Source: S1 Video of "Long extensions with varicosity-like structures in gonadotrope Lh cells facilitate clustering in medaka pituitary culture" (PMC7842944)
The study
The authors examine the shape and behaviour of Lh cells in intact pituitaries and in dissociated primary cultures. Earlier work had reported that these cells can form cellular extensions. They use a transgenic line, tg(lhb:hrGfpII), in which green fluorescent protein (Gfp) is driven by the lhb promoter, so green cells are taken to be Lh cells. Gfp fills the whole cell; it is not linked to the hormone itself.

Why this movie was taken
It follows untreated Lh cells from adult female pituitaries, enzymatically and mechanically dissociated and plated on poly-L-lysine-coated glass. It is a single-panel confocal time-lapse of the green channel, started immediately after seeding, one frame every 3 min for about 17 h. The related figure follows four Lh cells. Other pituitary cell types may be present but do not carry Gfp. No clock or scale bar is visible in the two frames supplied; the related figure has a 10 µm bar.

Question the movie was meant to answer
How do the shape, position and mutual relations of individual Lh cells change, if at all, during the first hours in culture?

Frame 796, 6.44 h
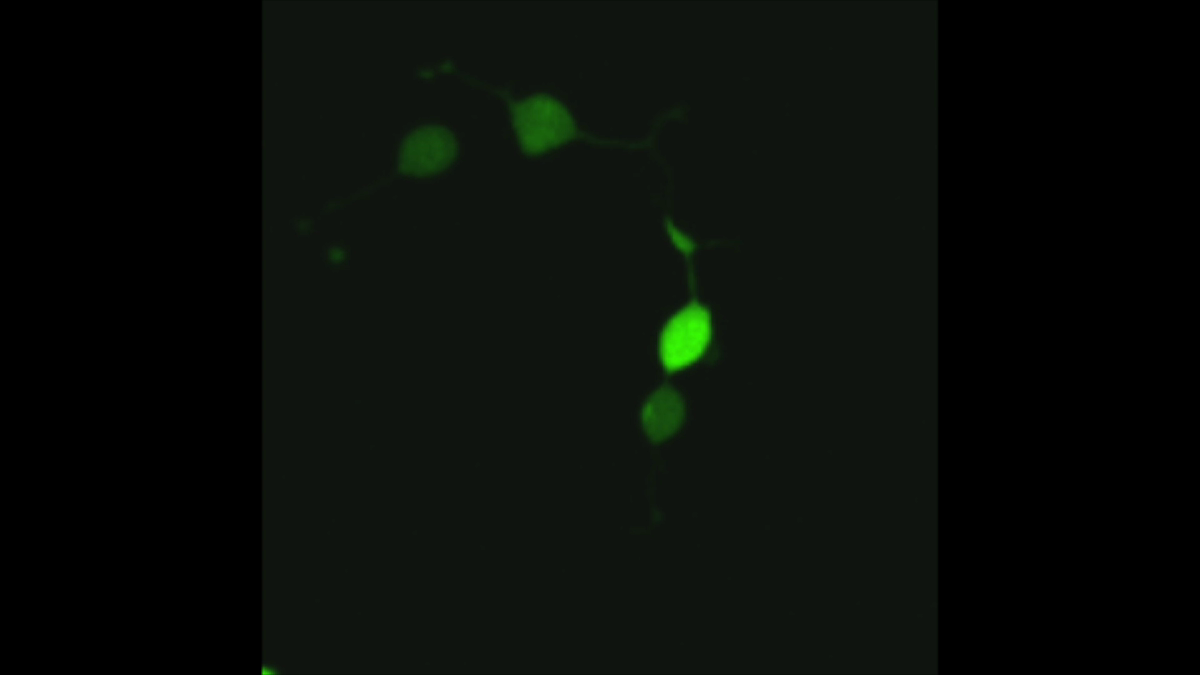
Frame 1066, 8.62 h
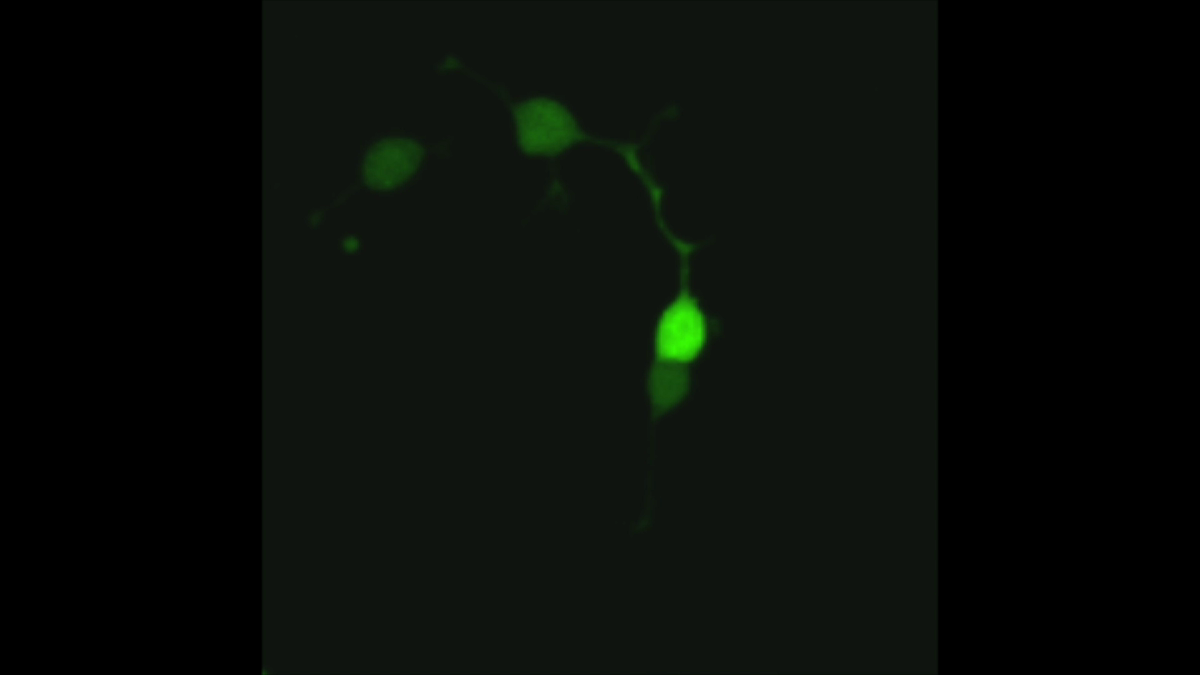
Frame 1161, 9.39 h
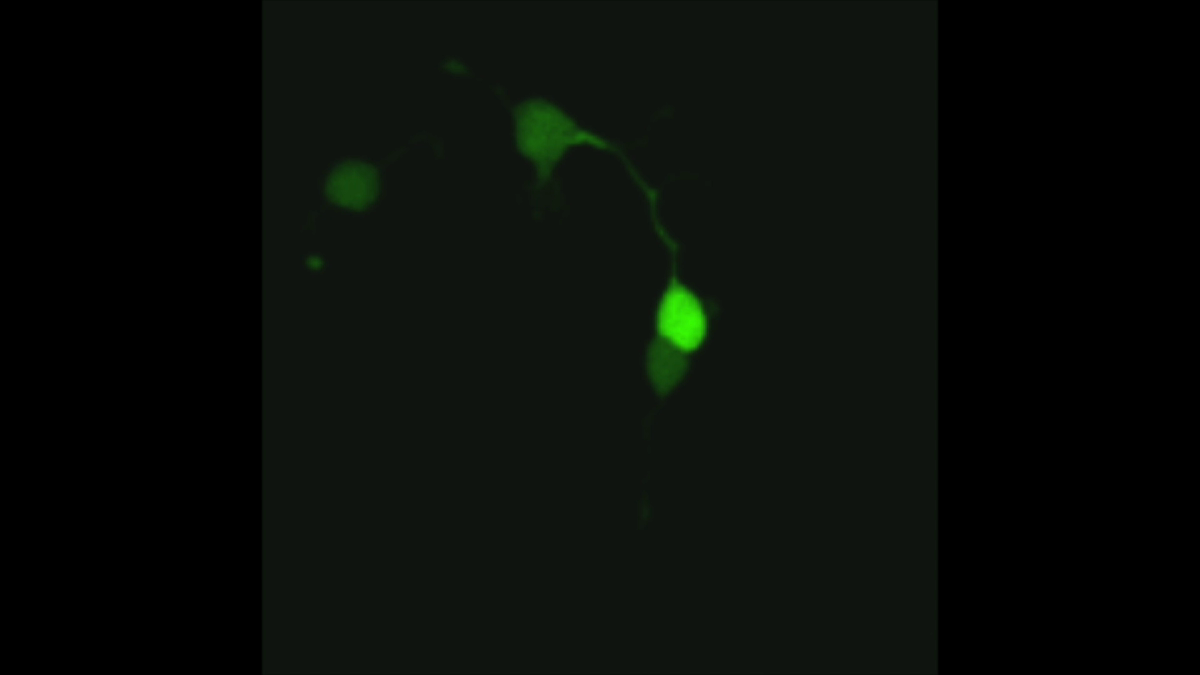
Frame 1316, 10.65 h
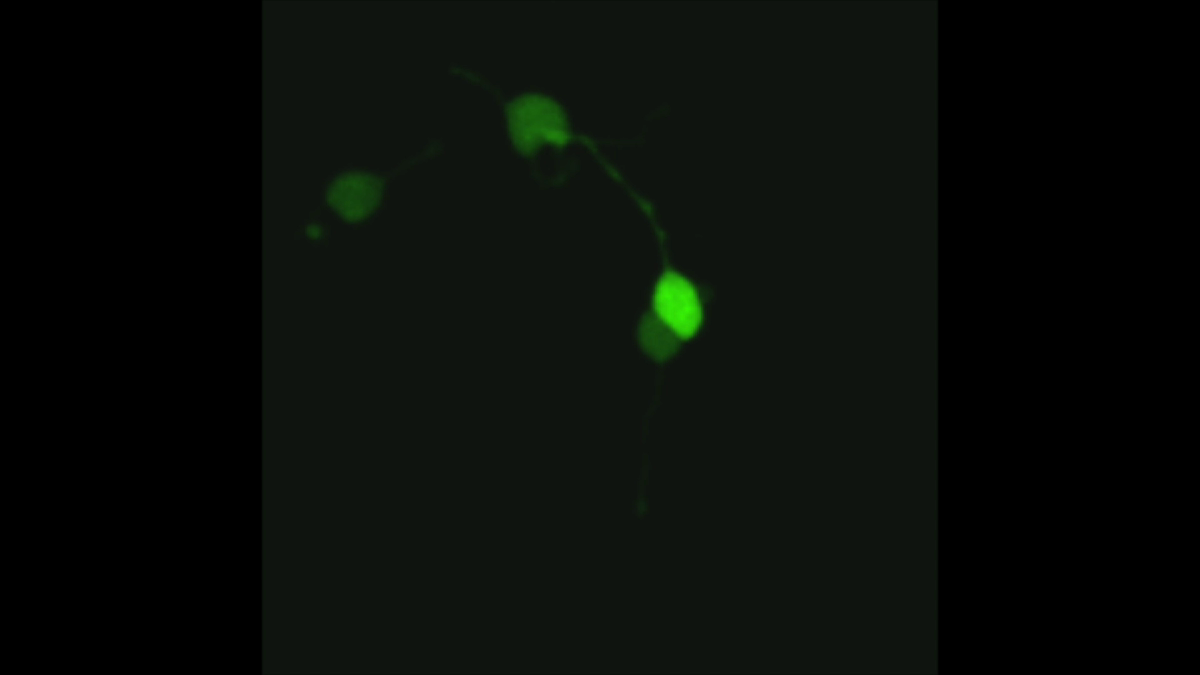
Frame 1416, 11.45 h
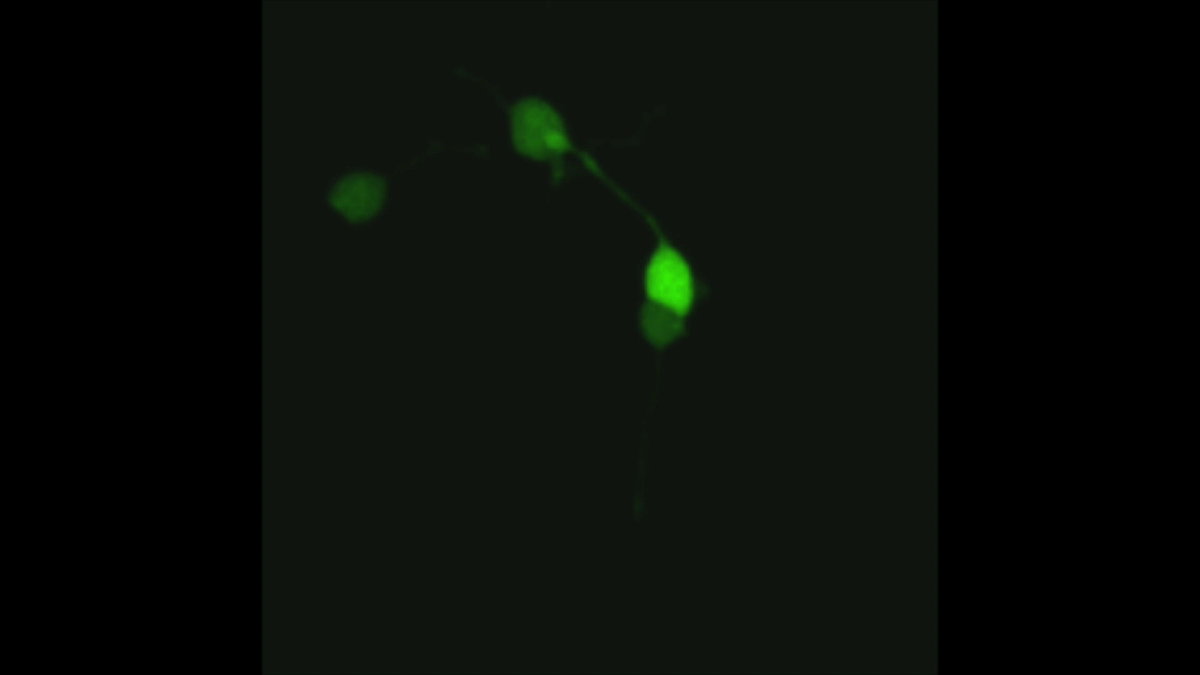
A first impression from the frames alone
All four cells change behaviour within about half an hour, as the second link becomes continuous. Between the sheets at 8.26 and 8.74 h, four changes coincide. The long-lived thin neck to the lower cell becomes a broad flat interface. The strand to the larger upper cell becomes continuous and richer in Gfp. The larger upper cell puts out a new branched process on a previously smooth side. The smaller upper cell, with no visible Lh link, jumps toward its process tip and then shows a process behind it. The notes describe these separately and do not mention the coincidence. Inference: a shared trigger is possible, such as a calcium or electrical signal once the chain closes, a secreted factor, or a pulse of contractility. A culture-wide disturbance (temperature, medium, light) or chance is also possible. Four cells with frequent events make chance a serious rival.

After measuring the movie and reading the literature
Near-simultaneous cell changes, but no shared trigger shown
In one culture, four changes among four fish pituitary hormone cells began within about 20 minutes, but they are not clearly closer in time than chance allows, and a companion movie shows unlabelled neighbour cells in contact at three of the four.

The idea that one trigger links the four changes is not supported, and no test of cause could be run: there is one culture and no calcium, tension or temperature record. The changes themselves are real, 4 of 4. On the S2 clock, the neck between the bipolar and lower cells starts to widen at 8.40 h and the strand to the larger upper cell refills from about 8.4 h. The smaller upper cell starts to jump at 8.65 h and the larger upper cell extends a new process at 8.75 h.

The proposed trigger, closure of the second link, comes too early. The strand is above background without a break from about 6.5 h, and Fig 5B marks the bridge at 7 h. At 8.4 h a thinned bridge is filled again.

S2 is the same culture with transmitted light. At 3 of 4 events an unlabelled cell is in contact. The bipolar cell's bright tip passes a large unlabelled cell and runs along the larger cell's existing branch. The larger cell's new process reaches a round unlabelled cell almost at once and draws it in. The smaller cell, long tethered to an elongated unlabelled cell, jumps as a blebbing one touches its base. The fourth event, the lower pair's merger, is a late step in an approach of hours. That contact causes movement is inference; each case was seen once.

Is the timing tighter than chance? Scanned over the movie, shuffled tracks match the 8.3-9.0 h peak in over half of trials; with the window fixed beforehand, p would be about 0.05. Planted synchrony is detected. Power is low and thin processes score weakly, so chance is not rejected and not proved.

Several measurements count against purely local causes. The transmitted background turns at 7.9-8.0 h and climbs by about half in 5 of 5 blank areas. A small whole-field flicker falls at 8.75 h. Both upper cells stay more active in shape after 8.5-8.6 h, and 3 of 5 unlabelled cells, all touching Lh cells, move more. On the other side, the larger cell's displacement changes at 6.65 h, 2 of 5 unlabelled cells move less, and 2 of 2 readable edge-clipped Lh cells show no rise. A calcium message along the chain is unlikely: in the paper, calcium crossed soma borders but not bridges, and the smaller cell has no visible Lh link.

The paper already reports the component behaviours, including orbiting of unlabelled cells. Only the coincidence is left as new. Green-only footage omits the unlabelled partners.

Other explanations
1. Culture-wide physical change (about 23%). For: background breaks at 7.9-8.0 h, then rises about 55% in 5 of 5 blank areas by ~11 h; drift of static objects had turned at 6.3-7.25 h. 3 of 5 unlabelled cells moved more at 8.4-8.8 h than at 6-8.2 h (1.26 to 1.51, 2.44 to 3.3, 4.97 to 6.23 px per 15 min), though all three touch Lh cells. Against: the ramp is slow; the other 2 of 5 unlabelled cells moved less (0.89 to 0.79, 0.89 to 0.61), and one of these is itself touched by the larger Lh cell; of three edge-clipped Lh cells, top (0.191 to 0.177) and left (0.338 to 0.210) did not rise; the top-left one rose (0.497 to 0.766, change point 8.5 h) while leaving the field, so it is unreliable. Lamp, condensation, evaporation and temperature cannot be separated.
2. Signal when the chain closes (about 5%). Against: link continuous from ~6.5 h; the smaller upper cell has no visible Lh link; the paper's uncaging shows calcium crossing soma borders but not bridges. For: soma contact broadens at 8.4 h, before two of the events, and the strand strengthens then.
3. Secreted factor or contractile pulse (about 5%). Not tested; 2 of 2 readable edge Lh cells show no rise.
4. Instrument artefact (about 2%). There is a small whole-field flicker at frame 176, 8.75 h (background 82, 79, 84; frame differences 4.4 and 5.5 against about 2-4 nearby) and registration steps of 1.0-1.3 px at frames 176, 181 and 182. These are too small for the tens of pixels moved, and the changes persist; whether the flicker marks a disturbance of the dish is untested.

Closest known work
Nearest: PMC7842944 (opened; source): same component events in the same movie. Left as new: only the coincidence in time, which is not shown to exceed chance. PMC5818004 (opened, passages): zebrafish islet cells with fine protrusions tether and coalesce; natural islet development described as asynchronous; different organ, in vivo. PMC8718804 (opened, passages): blue light can change PC3 cell motility, a precedent for an imaging effect; different cells. PMC10474047 (abstract only, not opened): gonadotrope adhesion and motility pathway; no synchrony in the abstract.

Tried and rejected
Duplicated frames (reduced to one per real image). Large stage or focus jump at onset (none; small flicker at 8.75 h reported). Top-left Lh cell change at 8.5 h (edge clipping). Rear-process box signal (too noisy to date). Shape-change index of non-Lh cells as a change-point test (NaN; only displacements used). Left-edge Lh cell template tracking (failed; windowed Gfp change used). Event test at z>6 (one series empty).

